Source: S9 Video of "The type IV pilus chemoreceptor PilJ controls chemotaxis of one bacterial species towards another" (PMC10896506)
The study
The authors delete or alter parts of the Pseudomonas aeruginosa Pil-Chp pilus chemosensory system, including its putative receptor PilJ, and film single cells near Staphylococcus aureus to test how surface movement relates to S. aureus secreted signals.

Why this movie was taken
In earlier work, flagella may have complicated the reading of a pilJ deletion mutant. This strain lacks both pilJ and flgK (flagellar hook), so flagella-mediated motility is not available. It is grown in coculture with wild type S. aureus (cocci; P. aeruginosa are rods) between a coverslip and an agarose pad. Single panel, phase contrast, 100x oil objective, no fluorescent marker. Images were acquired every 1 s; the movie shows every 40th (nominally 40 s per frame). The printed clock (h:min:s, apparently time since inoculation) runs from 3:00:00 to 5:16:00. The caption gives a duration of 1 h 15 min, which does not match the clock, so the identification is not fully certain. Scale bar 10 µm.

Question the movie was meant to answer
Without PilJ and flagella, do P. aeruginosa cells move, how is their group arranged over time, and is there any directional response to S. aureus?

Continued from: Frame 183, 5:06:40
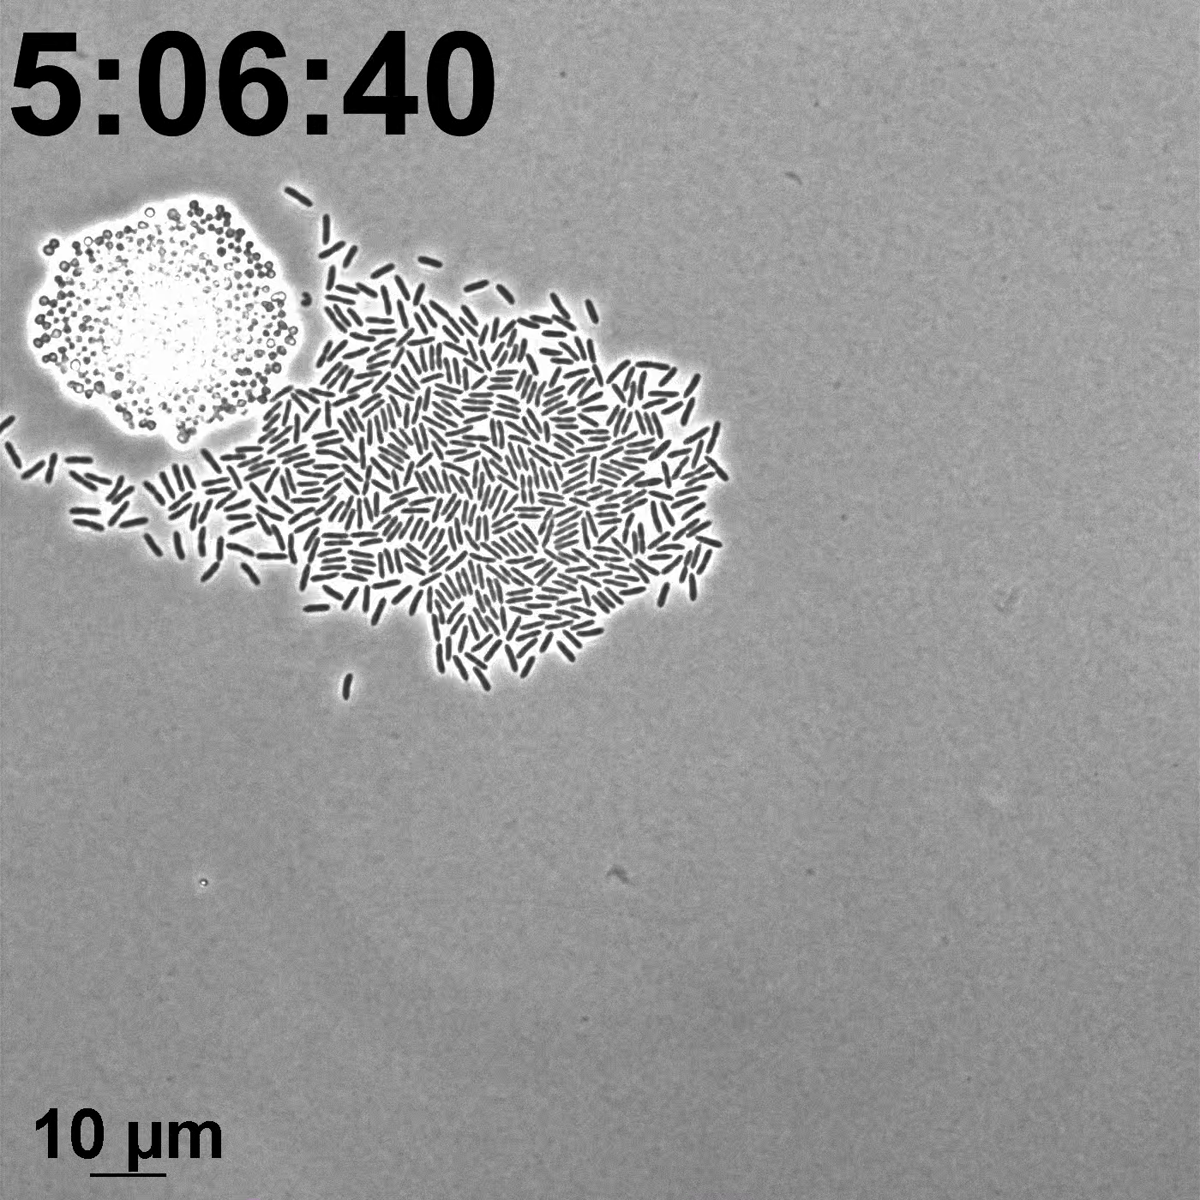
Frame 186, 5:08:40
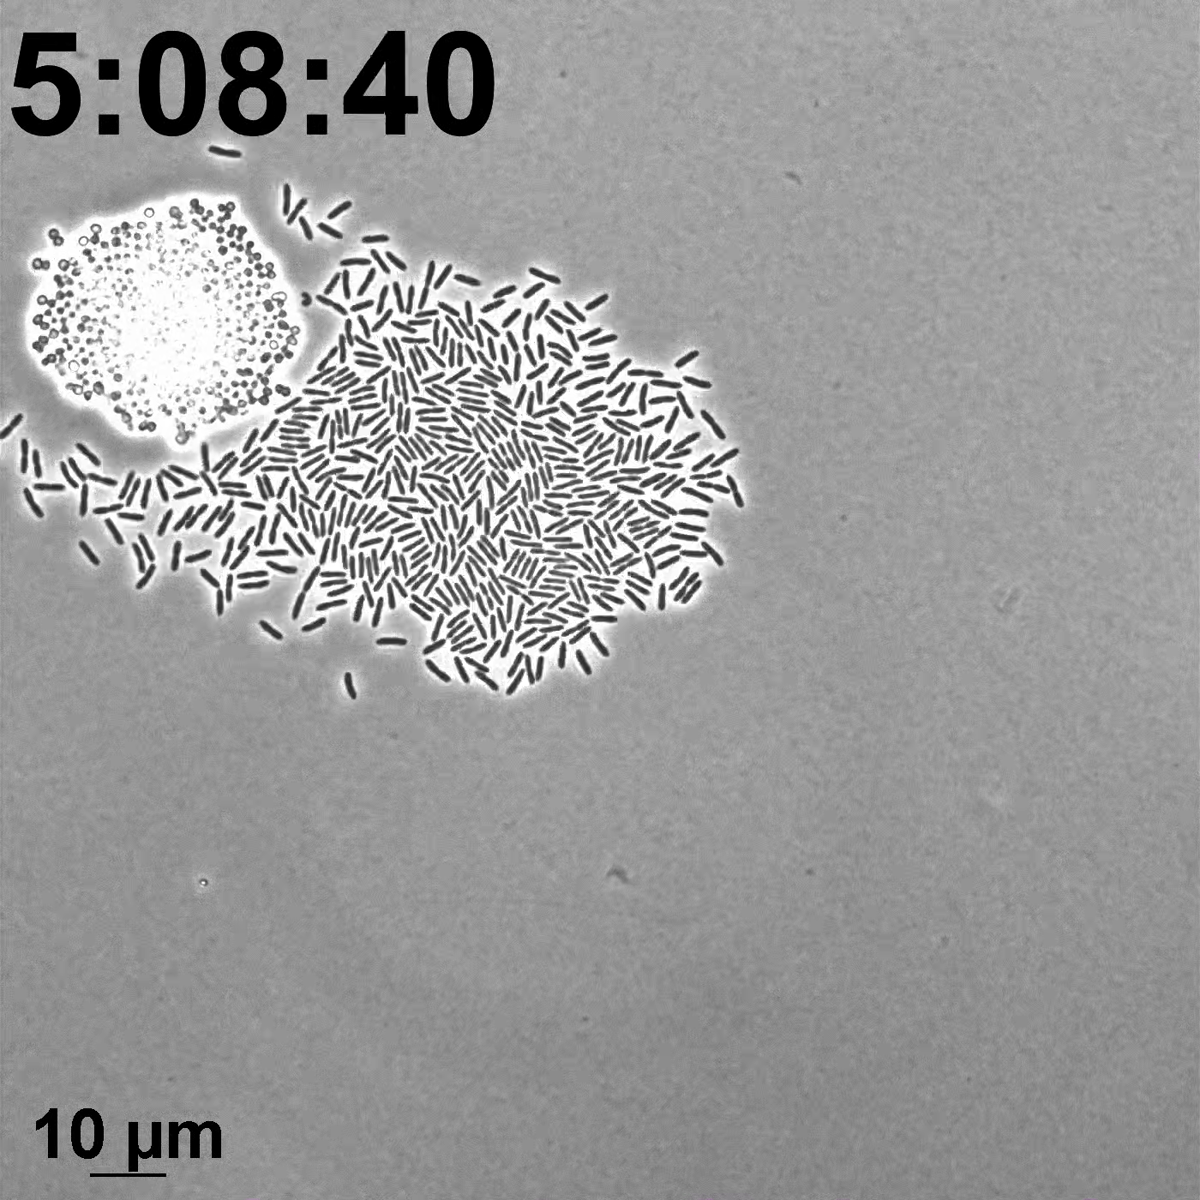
The *P. aeruginosa* behave as a fluid, loosely linked group: cells stray from the edge, but most are soon overtaken. The upper flank catches up with the rods that had scattered from it, so that scatter was mostly temporary. Cell contacts or shared liquid probably help hold the group together.

The foremost upper rod travels alone, covering about 11 µm in two minutes while curving over the *S. aureus* cluster at a nearly constant distance; about five others follow as a loose band. In one 40 s step it shifts about 4 µm almost broadside and it rocks by about 45° or more between frames. Twitching rods are pulled from a pole and mostly travel along their length, so this looks more like a rod drifting or diffusing in liquid. Circling shows neither climbing toward a source nor random departure, and a fluid film around the thick cluster could guide it. Meanwhile the lower arm widens away from the cocci, the far flank advances about 2 µm, and the isolated rod only pivots.

A few more cocci loosen, including some on the rod-free side, which favours the pile spreading by itself there. Rods now reach the stray cocci near the upper arm without shifting them.

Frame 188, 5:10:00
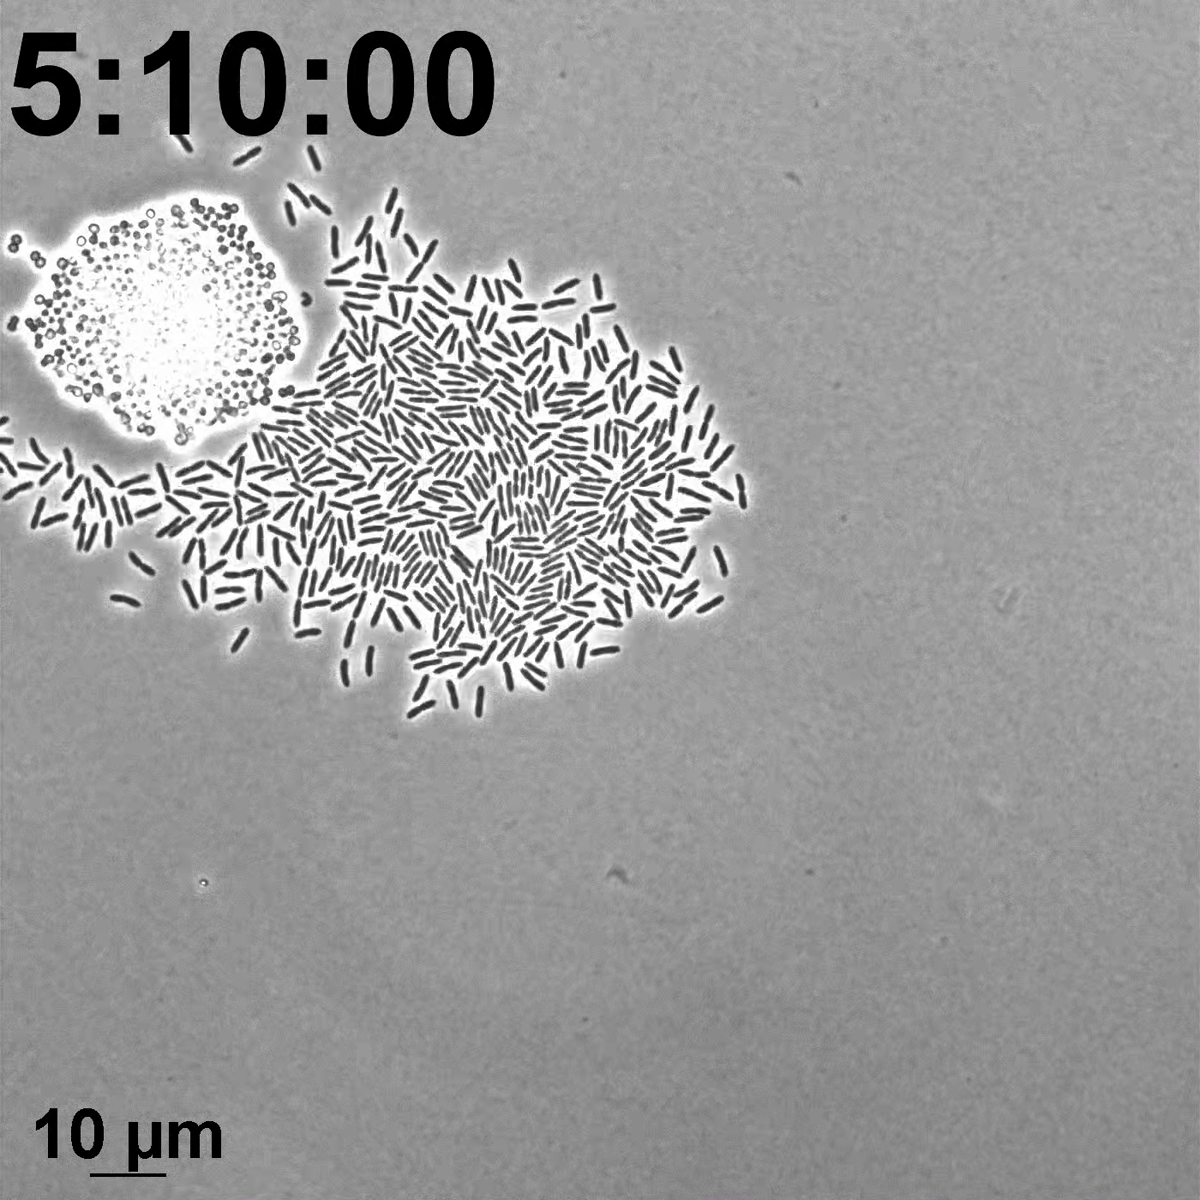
The *P. aeruginosa* keep streaming around both sides of the *S. aureus* cluster, but individual rods move unevenly. The foremost upper rod slows, gaining only about 5 µm in 80 s, while two rods come forward from behind the band that trails it. Many free rods also turn by tens of degrees within 40 s. Random drift of poorly attached rods would give such uneven travel; uncoordinated, weak pilus pulls could too. Behind them the upper flank extends roughly 6 µm past the cocci rather than into them. The lower arm fills with rods, and its lower edge still sheds singles away from *S. aureus*. One rod settles beside the formerly isolated one. A gap a few micrometres wide opens deep in the group, so rearrangement reaches the interior.

On the rod-free side, small clumps of cocci shift outward by about 4 to 5 µm. Cocci have no pili or flagella, and growth is too slow, so collapse of the pile or liquid flow probably carried them; rods hidden beyond the field edge could also pull. The stray cocci near the upper arm stay put as the neighbouring rods move off.

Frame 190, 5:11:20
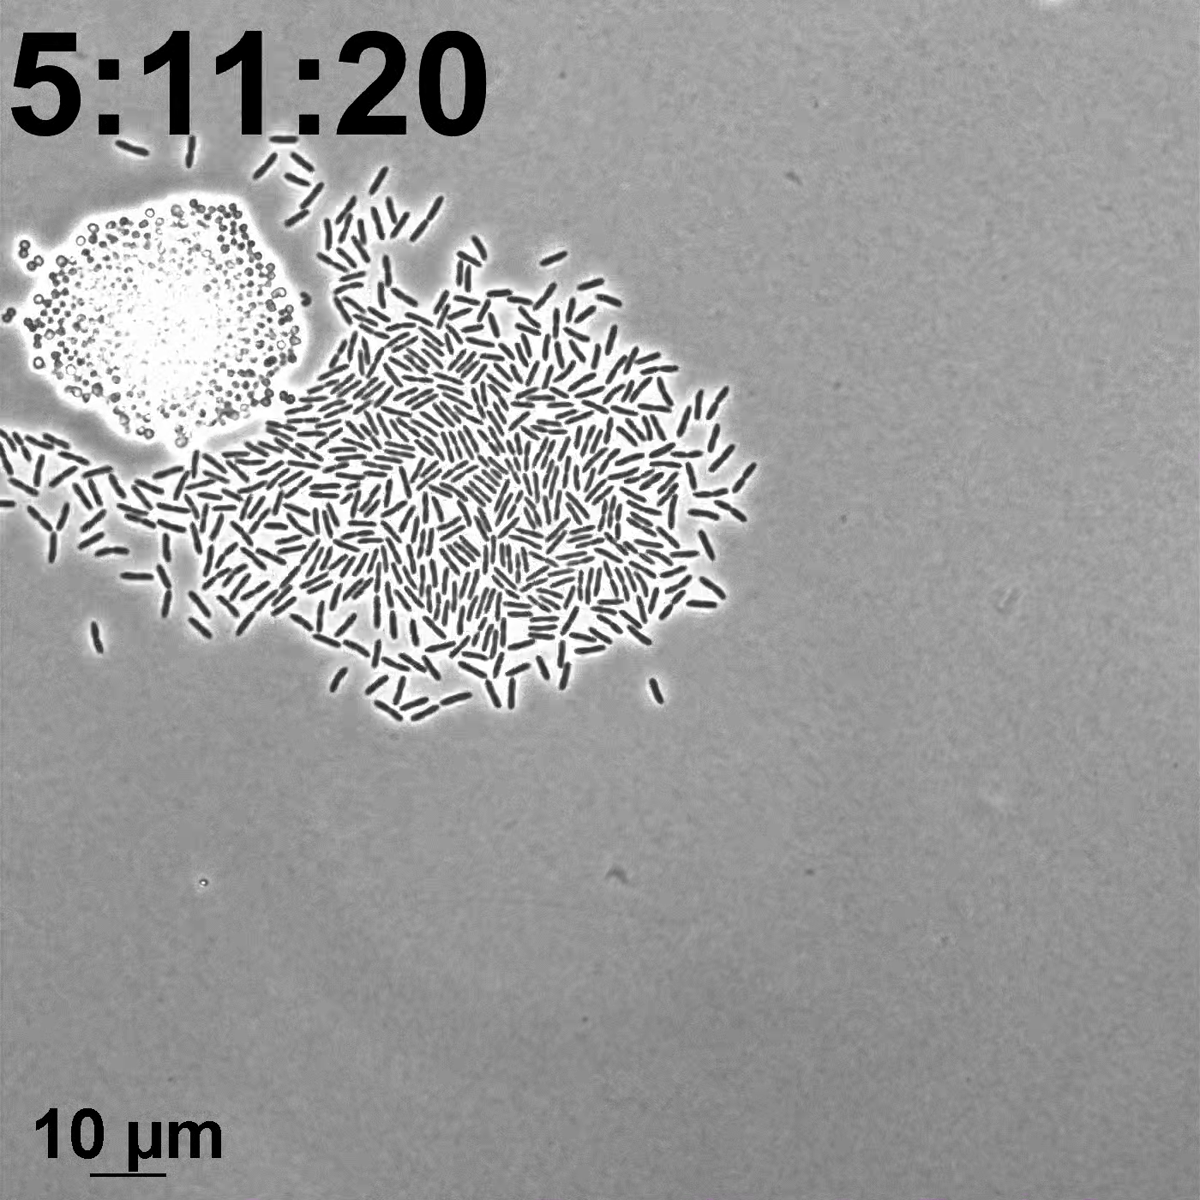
The *P. aeruginosa* keep circling the *S. aureus* cluster while rods also spread away from it. The two foremost upper rods each advance about 7 µm in 80 s, still skirting the cocci, and about six rods re-form a loose band behind them. On the flank opposite the cocci, a rod separates after 5:10:40 and ends about 6 µm from the group, the clearest departure yet directly away from *S. aureus*. The advancing lower edge now overtakes the long-isolated lower rod, which can no longer be told from its neighbours. Departures away from the cocci suggest undirected spreading, though so few cells cannot exclude a population bias.

Most rods stay linked: several lower singles rejoin the edge, and the deep gap closes within 40 s, as neighbours rearrange faster than growth allows. Freed rods jostling in a thin liquid layer would do this, as could weak pilus pulls.

On the rod-free side, one small clump of cocci swings back 1 to 2 µm. Continued collapse of the pile alone would not explain that; loose tethering or fluid movement could, and moving liquid would act on rods as well.

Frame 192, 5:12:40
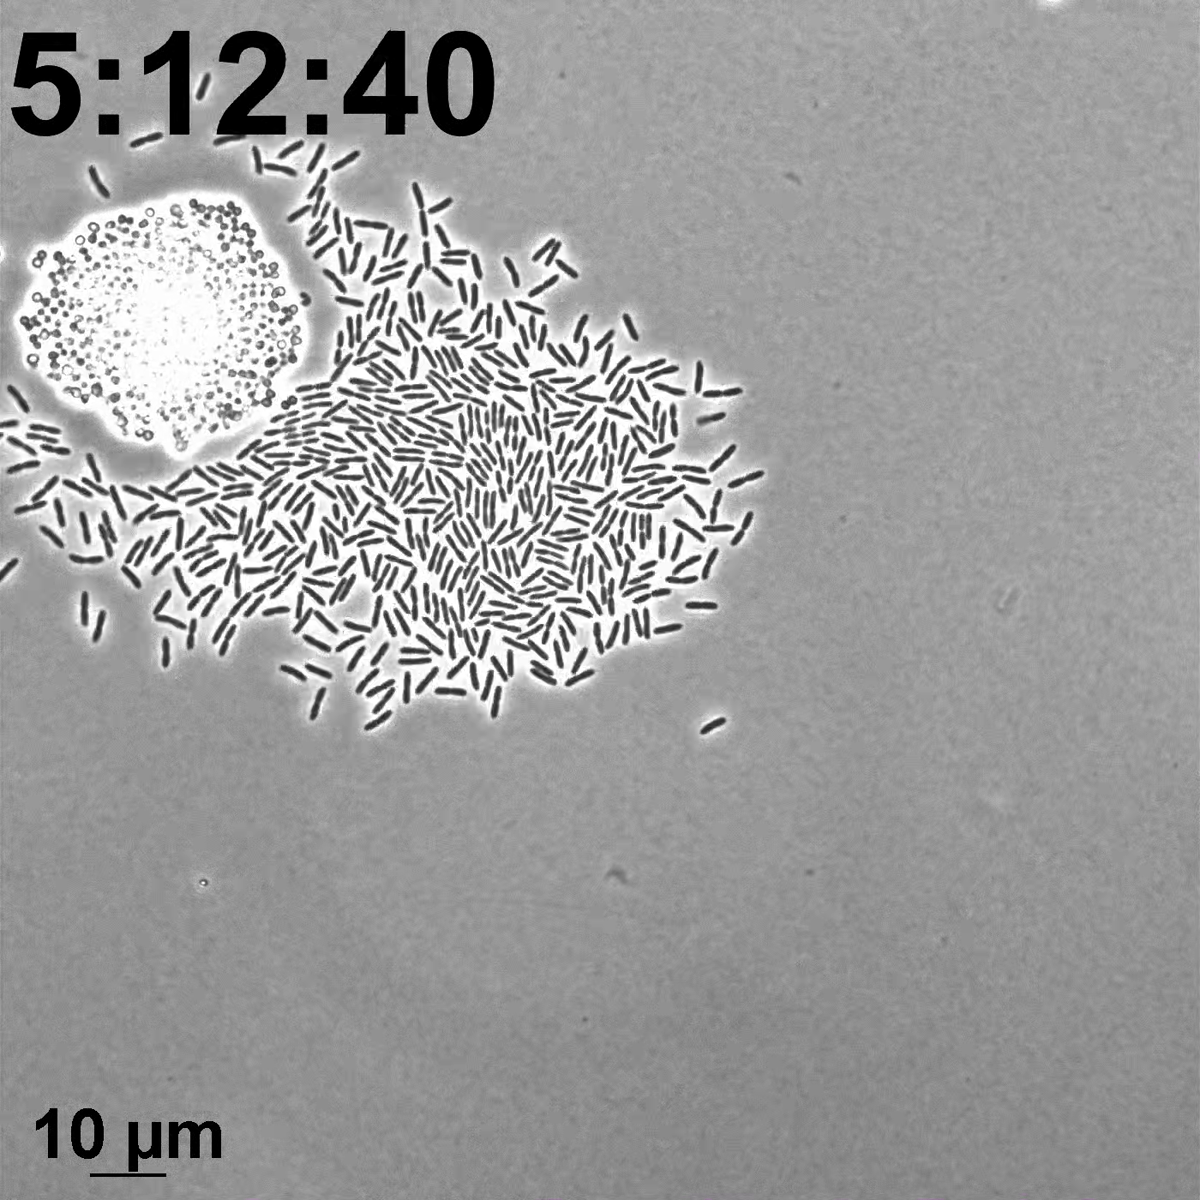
The *P. aeruginosa* keep circling the *S. aureus* cluster, and some rods now move alone. The rod that separated on the flank opposite the cocci moves about 5 µm in each 40 s step and ends roughly 15 µm from its nearest groupmate. It goes mostly sideways: over 4 µm of each step is across its long axis, and it turns by about 70° in the second. Pili pull a rod from its poles, so broadside travel with tumbling points instead to a detached rod diffusing or drifting in liquid. Its path away from *S. aureus* therefore says little about steering.

The foremost upper rods behave alike, moving about 4 µm per step largely sideways while turning 60 to 75°; one ends 3 to 4 µm closer to the cocci. Such a turn need not be steering. Another rod appears farther out from the cluster, its route partly hidden by the clock. Lower-arm rods climb the cluster's side, so the rod-free stretch shrinks.

There, the loose clumps of cocci drift out of the field while others sit back at the margin. Moving liquid or unseen rods could carry them.

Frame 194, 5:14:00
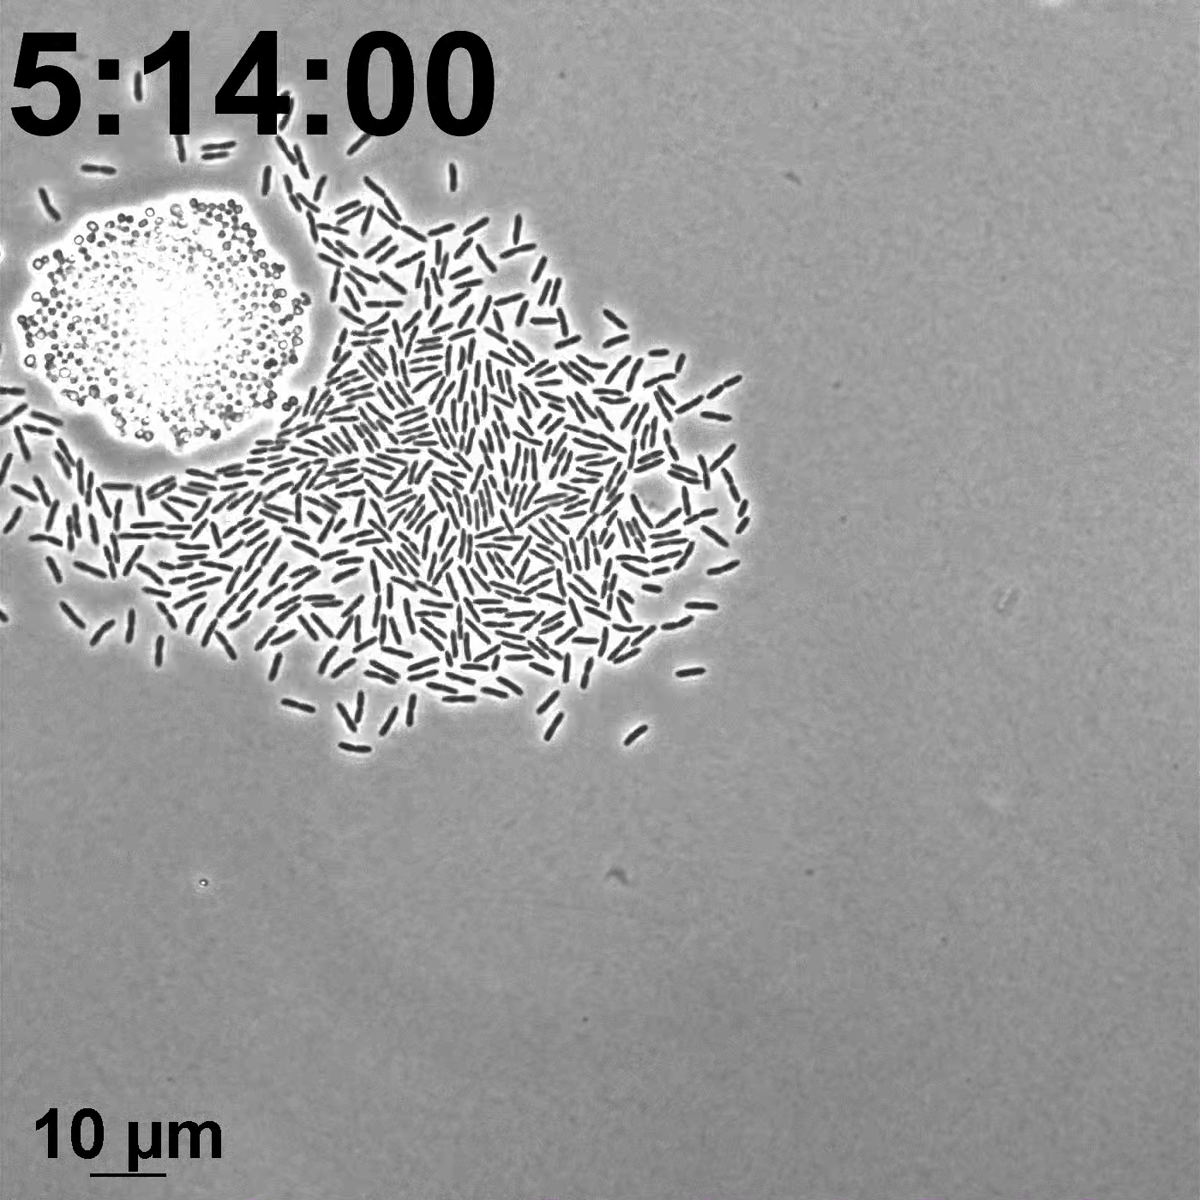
The lone rod below the *P. aeruginosa* group reverses its outward course, so its departure from *S. aureus* was not sustained. It apparently travels about 8 µm back along the group's lower side in the first 40 s, this time mainly lengthwise, and only about 2 µm in the next, ending roughly 10 µm from its nearest groupmate. One long step is consistent with either a pilus-driven run or drift in liquid; with its earlier broadside travel, a poorly attached rod wandering back and forth fits better than a steady escape.

Above the cluster, the three foremost rods each advance about 7 to 8 µm and still skirt the cocci, turning and slipping sideways as they go, while more rods fill in behind, including a pair side by side. The upper flank sheds a single rod away from *S. aureus*. The far flank gains nothing, yet a gap about 4 µm wide opens just inside it, so cells there are rearranging rather than merely being pushed.

The cluster and its stray cocci barely shift, which argues against strong bulk flow and leaves diffusion of loosened rods or weak pulling, though anchored cocci might resist a current. Steering remains unproven.

